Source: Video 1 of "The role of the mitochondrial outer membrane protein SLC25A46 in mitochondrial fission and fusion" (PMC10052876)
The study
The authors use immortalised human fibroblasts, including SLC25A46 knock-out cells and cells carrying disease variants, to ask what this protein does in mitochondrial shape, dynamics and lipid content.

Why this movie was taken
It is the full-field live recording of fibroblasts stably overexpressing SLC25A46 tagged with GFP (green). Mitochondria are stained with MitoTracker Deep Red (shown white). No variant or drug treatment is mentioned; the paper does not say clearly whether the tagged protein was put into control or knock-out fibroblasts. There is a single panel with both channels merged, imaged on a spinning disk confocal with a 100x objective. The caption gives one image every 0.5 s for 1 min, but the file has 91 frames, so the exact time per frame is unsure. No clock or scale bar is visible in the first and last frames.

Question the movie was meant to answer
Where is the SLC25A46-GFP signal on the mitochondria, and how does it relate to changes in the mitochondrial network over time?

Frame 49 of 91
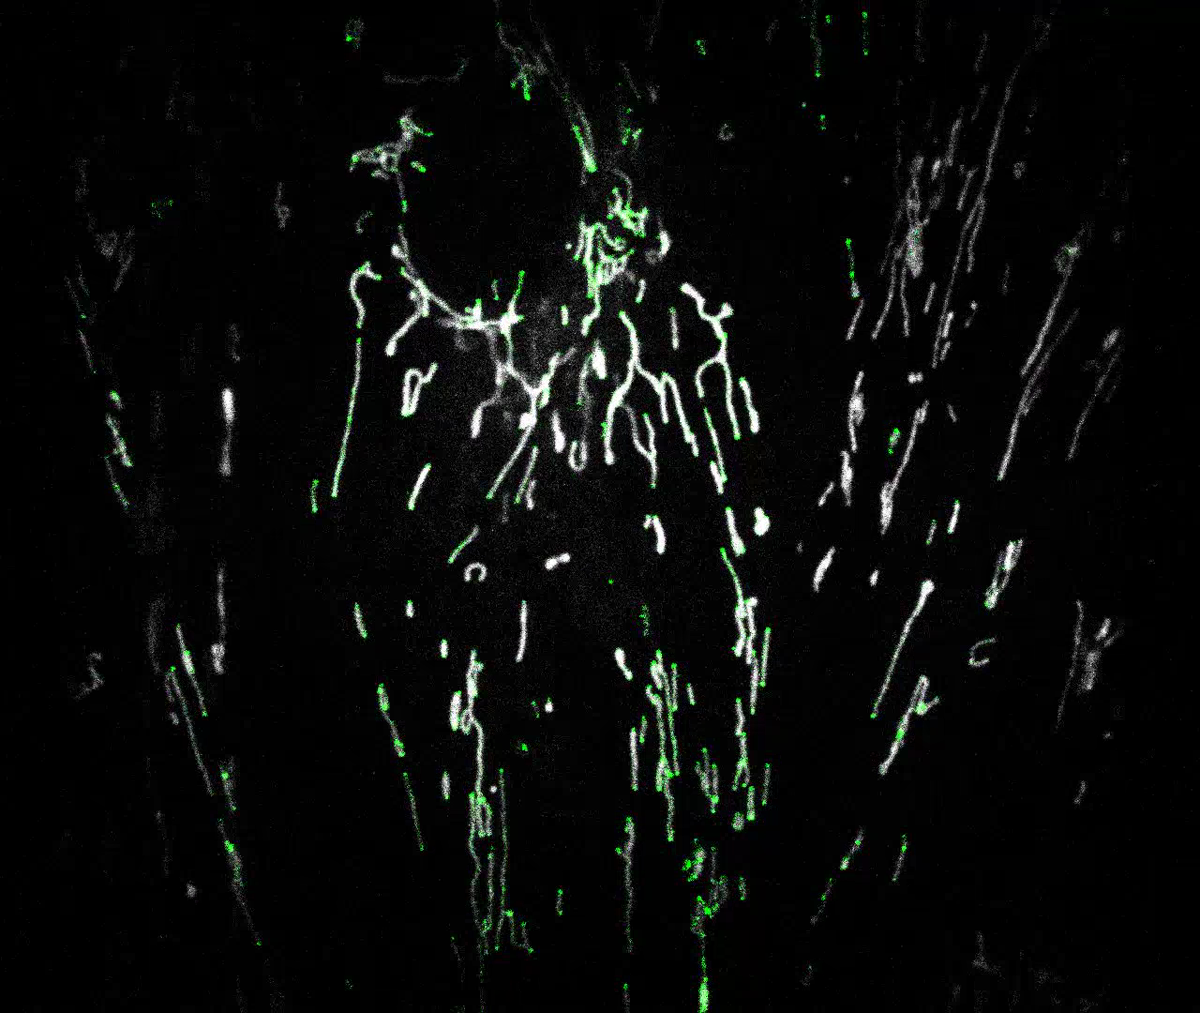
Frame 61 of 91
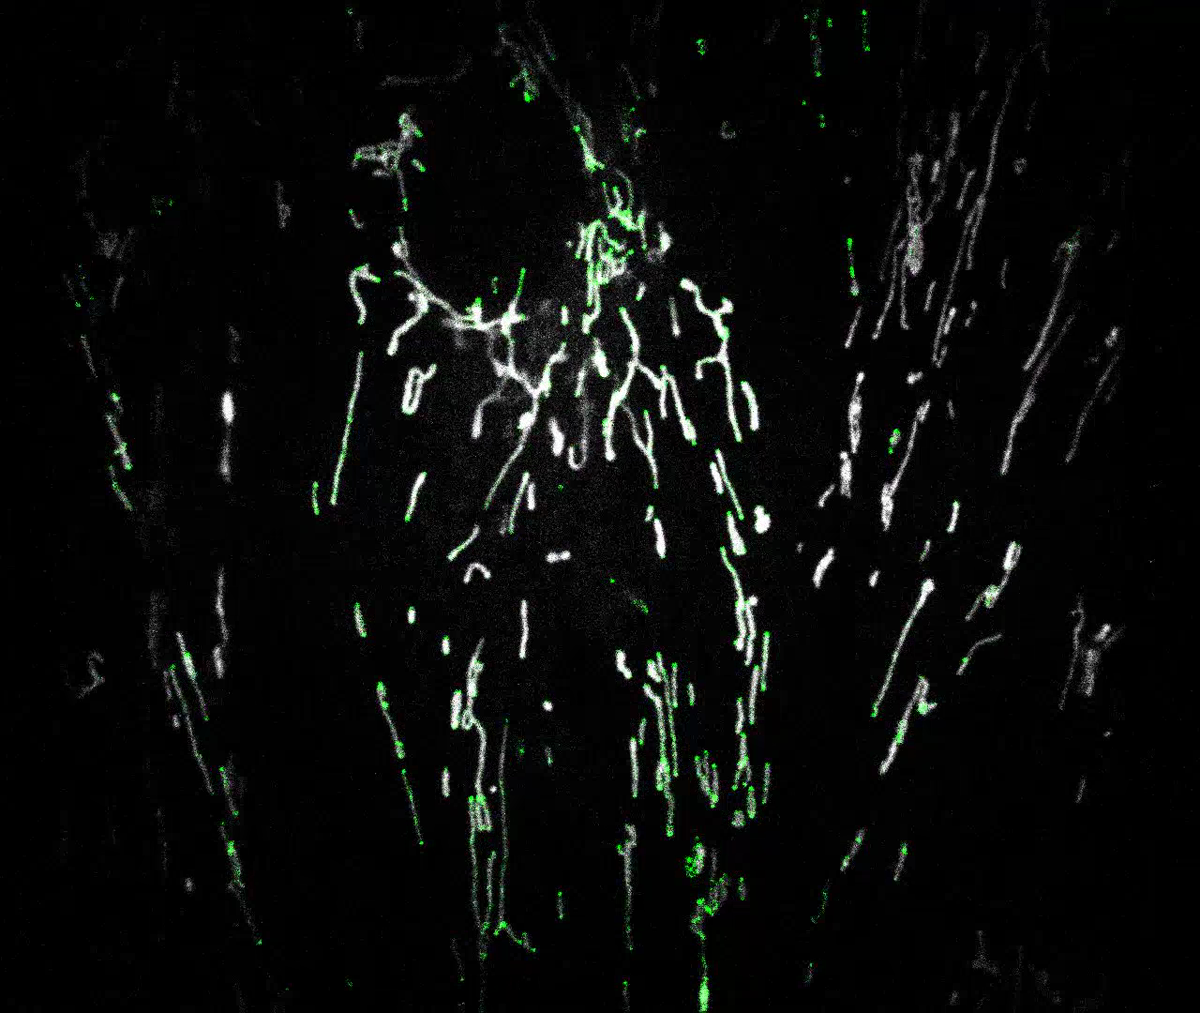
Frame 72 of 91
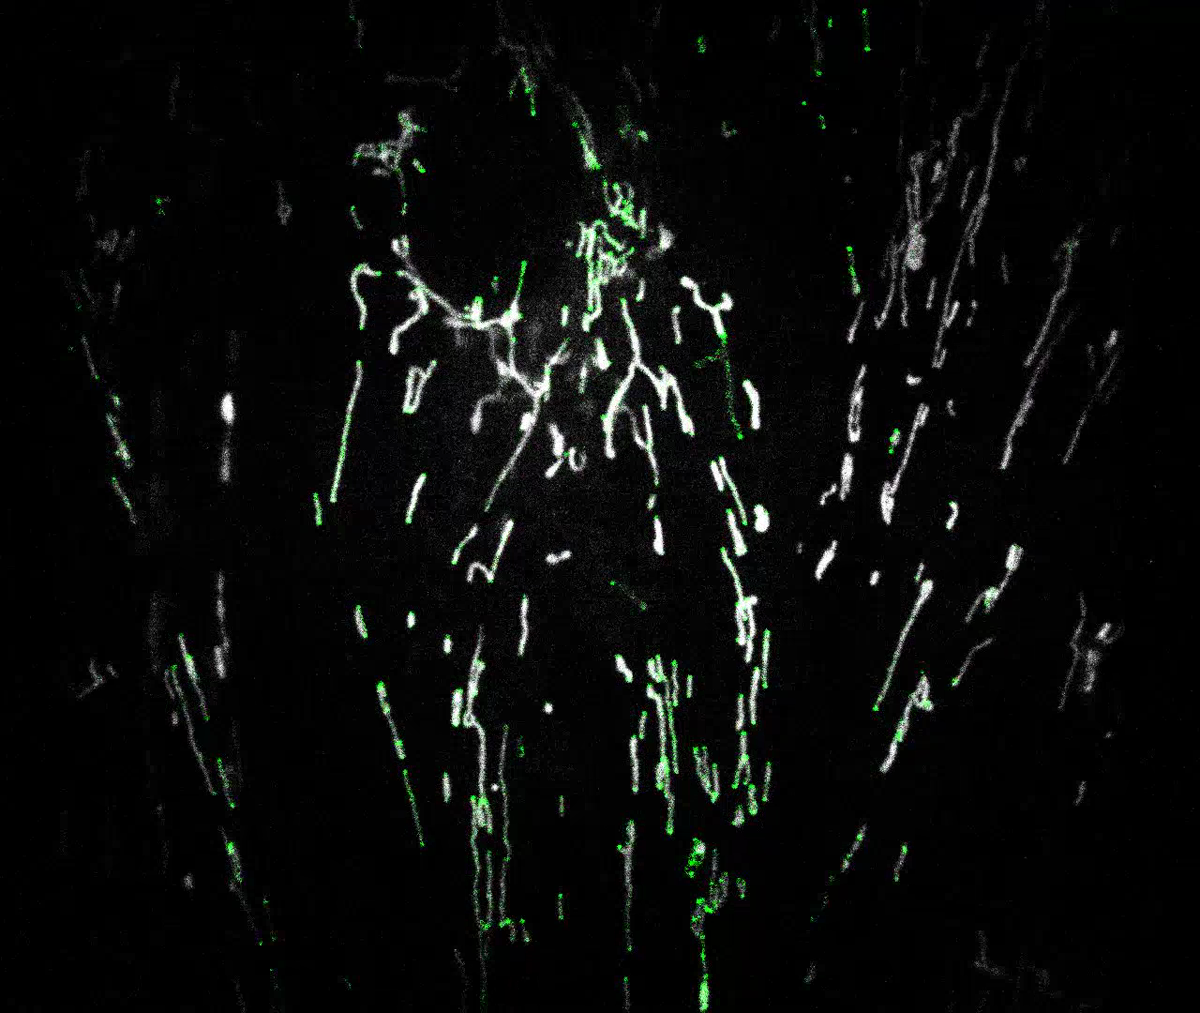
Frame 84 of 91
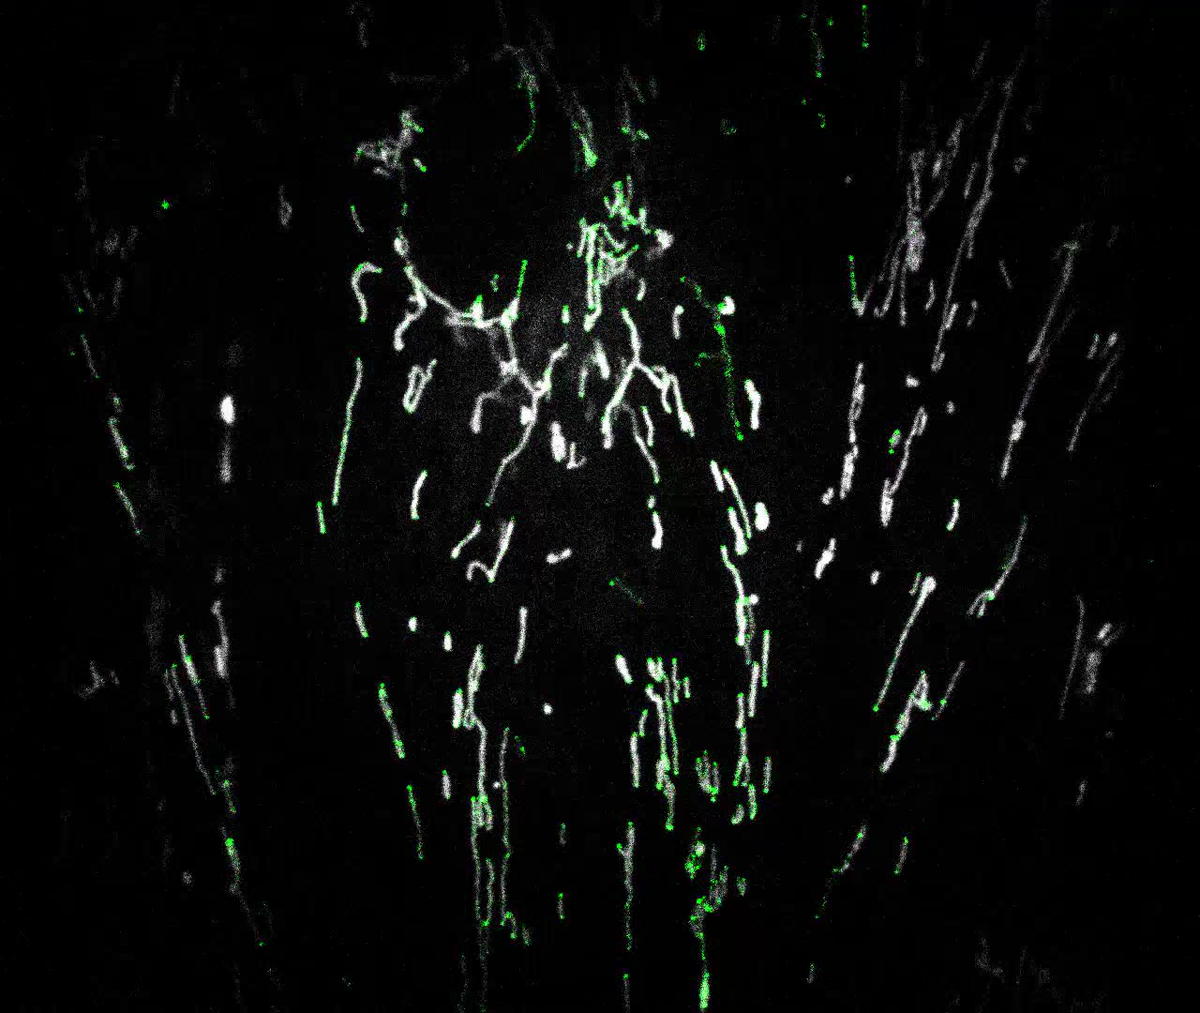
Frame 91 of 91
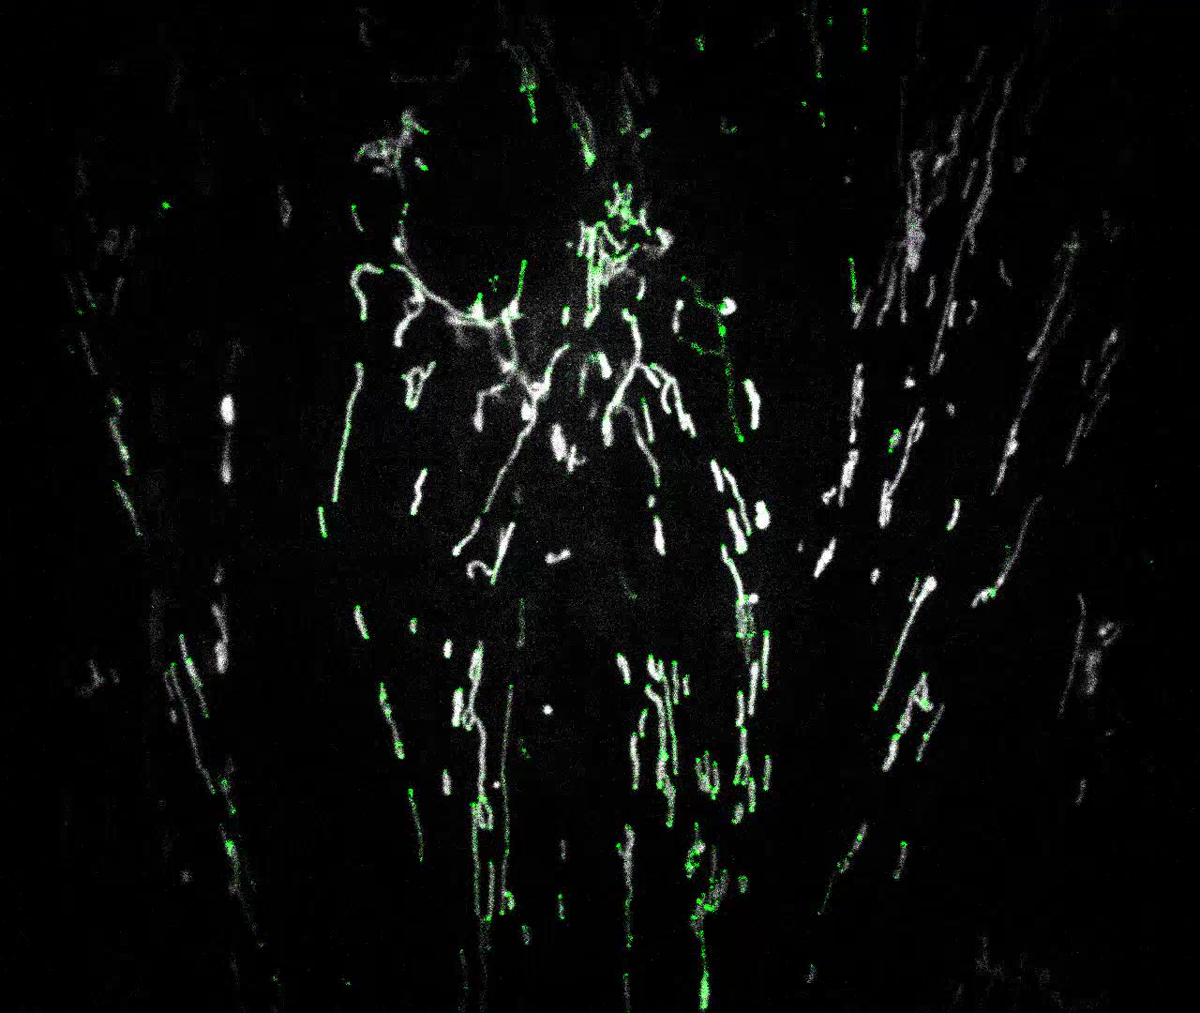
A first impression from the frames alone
Joined mitochondrial compartments lose MitoTracker in sequence across a boundary marked by SLC25A46-GFP, while a side knob stays bright. Seen: the branched segment is fully stained at frame 65, about half stained at 67 and nearly dye-free by 70-72, with a sharp edge against the tubule above. That tubule is bright at 75 and mostly dye-free by 78. A knob attached to it stays bright to 91. SLC25A46-GFP runs without an obvious gap through the dim parts, and a focus persists at the former boundary. Inference: at least three sealed inner-membrane compartments lie under an outer membrane that looks continuous, and failure in one may raise the risk in the next. Established: inner-membrane division before outer-membrane scission has been described in other cells, but a stable, persistent partition with serial failure is less commonly shown. Shared light stress could explain the sequence without any signal passing between compartments.

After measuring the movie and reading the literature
Touching mitochondria abruptly lose dye one after another
In one place in one cell, two mitochondrial pieces that look joined dumped their dye about ten frames apart while a third attached piece kept it, so they behave as separate electrical units, probably separate mitochondria touching; whether the first loss caused the second is untested.

No test here can settle continuity or cause: that needs matrix photoactivation, a potential probe at low light and electron microscopy. The case is one touching pair, in one cell, in one movie.

The dye loss is real. A branched segment on the outer edge of the network loses almost all MitoTracker between frames 65 and 70, along its whole length at once, up to a sharp edge. The tubule above stays full for nine to ten frames, then empties as a unit between 75 and 80. A side knob stays bright to the end. Neighbours are steady, so this is not bleaching. SLC25A46-GFP stays visible in the emptied parts, so it is not loss of focus. Background beside each segment rises briefly while distant background does not: dye is released. Loss of inner-membrane potential in separate electrical units is the likely meaning, but it is inferred.

The first reader proposed sealed inner compartments under one outer membrane. Earlier frames favour two mitochondria in contact: a small hole at the join at first, an offset step at 26, a dye dip with a GFP focus from 30 to 46, then side-by-side widening from 8-9 to 11-12 pixels at 52-62. Against this, two GFP foci were detected in only some frames (49, 52, 55, 64), a single one in others, and the pieces never part. Shared outer membranes remain possible. Most tips and branches carry SLC25A46-GFP, so a focus there is no evidence for a special barrier.

'Failure' is neither shown nor excluded. Four other places lose dye abruptly. One refills by measurement, two restain by eye and one stays dim. Neither target segment refills. The lower had 25 frames, longer than the roughly 18 after which the measured tubule began to refill. So reversible flickers explain some events in this cell, but the target may be lasting.

Whether the first loss provoked the second is untested. A rough simulation with guessed contacts gives a 2-17% chance of such a pair, after the fact, and the attached knob was spared. Direct coupling is unlikely, as the upper tubule kept its dye while its partner emptied.

The nearest opened paper already used flickers to split one apparent network into five electrical units; light-induced reversible flickers are also known. What is left is one example beside a SLC25A46-GFP focus. The source passages and Figure 3 do not report it, and the other movies are crops without this region.

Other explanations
Probabilities overlap where noted.
1) Inner-membrane partition under one shared outer membrane (first reader): ~20%. For: GFP runs on through the join, the pieces stay together, mostly one focus. Against: hole, offset step and side-by-side widening before the loss. Light microscopy cannot decide.
2) Fission completed or under way at the join before the loss: ~20%, overlaps with the main account. For: dye dip and focus at f28-46. Against: hole at the join from f1.
3) Causal spread from lower to upper (ROS, ions): ~15%, compatible with any of these. For: touching, 10-frame delay, dye released nearby. Against: 1 pair only; the knob attached to the upper piece is spared (0 of 1 further step). A rough simulation with guessed unit and contact numbers gives a 2-17% chance of such a pair, post hoc and assuming no clustering.
4) Direct electrical coupling: <5%; the upper piece keeps its dye 9-10 frames after the lower starts to empty.
5) Bleaching, focus loss or codec: <3%.

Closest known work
Nearest: PMC4655370 (opened by keyword): photo-induced TMRE flickers split one apparent network into five electrically discontinuous mitochondria. Same logic and kind of event; differs in cell and dye. Left as new: one example in a fibroblast with SLC25A46-GFP marking the boundary.
PMC4244163 (opened): light-induced reversible TMRM flickers in myotubes; released dye may be taken up by adjacent domains.
PMC3981180 (opened): contiguous mitochondria can couple electrically without matrix mixing; here they were uncoupled for ~10 frames.
PMC5472732 (opened): inner-compartment constriction before division, with transient depolarisation, in neurons; closest to the partition reading.
PMC11853634 (opened): phototoxicity of red mitochondrial dyes in fibroblasts; shape change rather than serial loss.
PMC2813265 (abstract only): model of neighbour-to-neighbour collapse by ROS-induced ROS release.
PMC4332397 (abstract only): junctions between adjacent mitochondria.

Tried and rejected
Bleaching, focus loss, splicing and codec noise. The first block-based loss search was swamped by motion; a version requiring retained GFP gave seven candidates: two target segments, four confirmed by eye, one unchecked. It is not a complete census and misses motile or crowded mitochondria. GFP brightening at the join after the loss was not taken as recruitment, since saturated white hides GFP in the merge; the same limit weakens the count of GFP foci before the loss. The dim lower segment brightens slightly at f76-78 (lower junction ~39-48 to 56): perhaps released dye or stray light; not relied on. The fixed knob box reads 42 at f1 because the knob lay elsewhere. My earlier statement that the target pair simply lacked time to recover did not hold for the lower segment and is withdrawn.

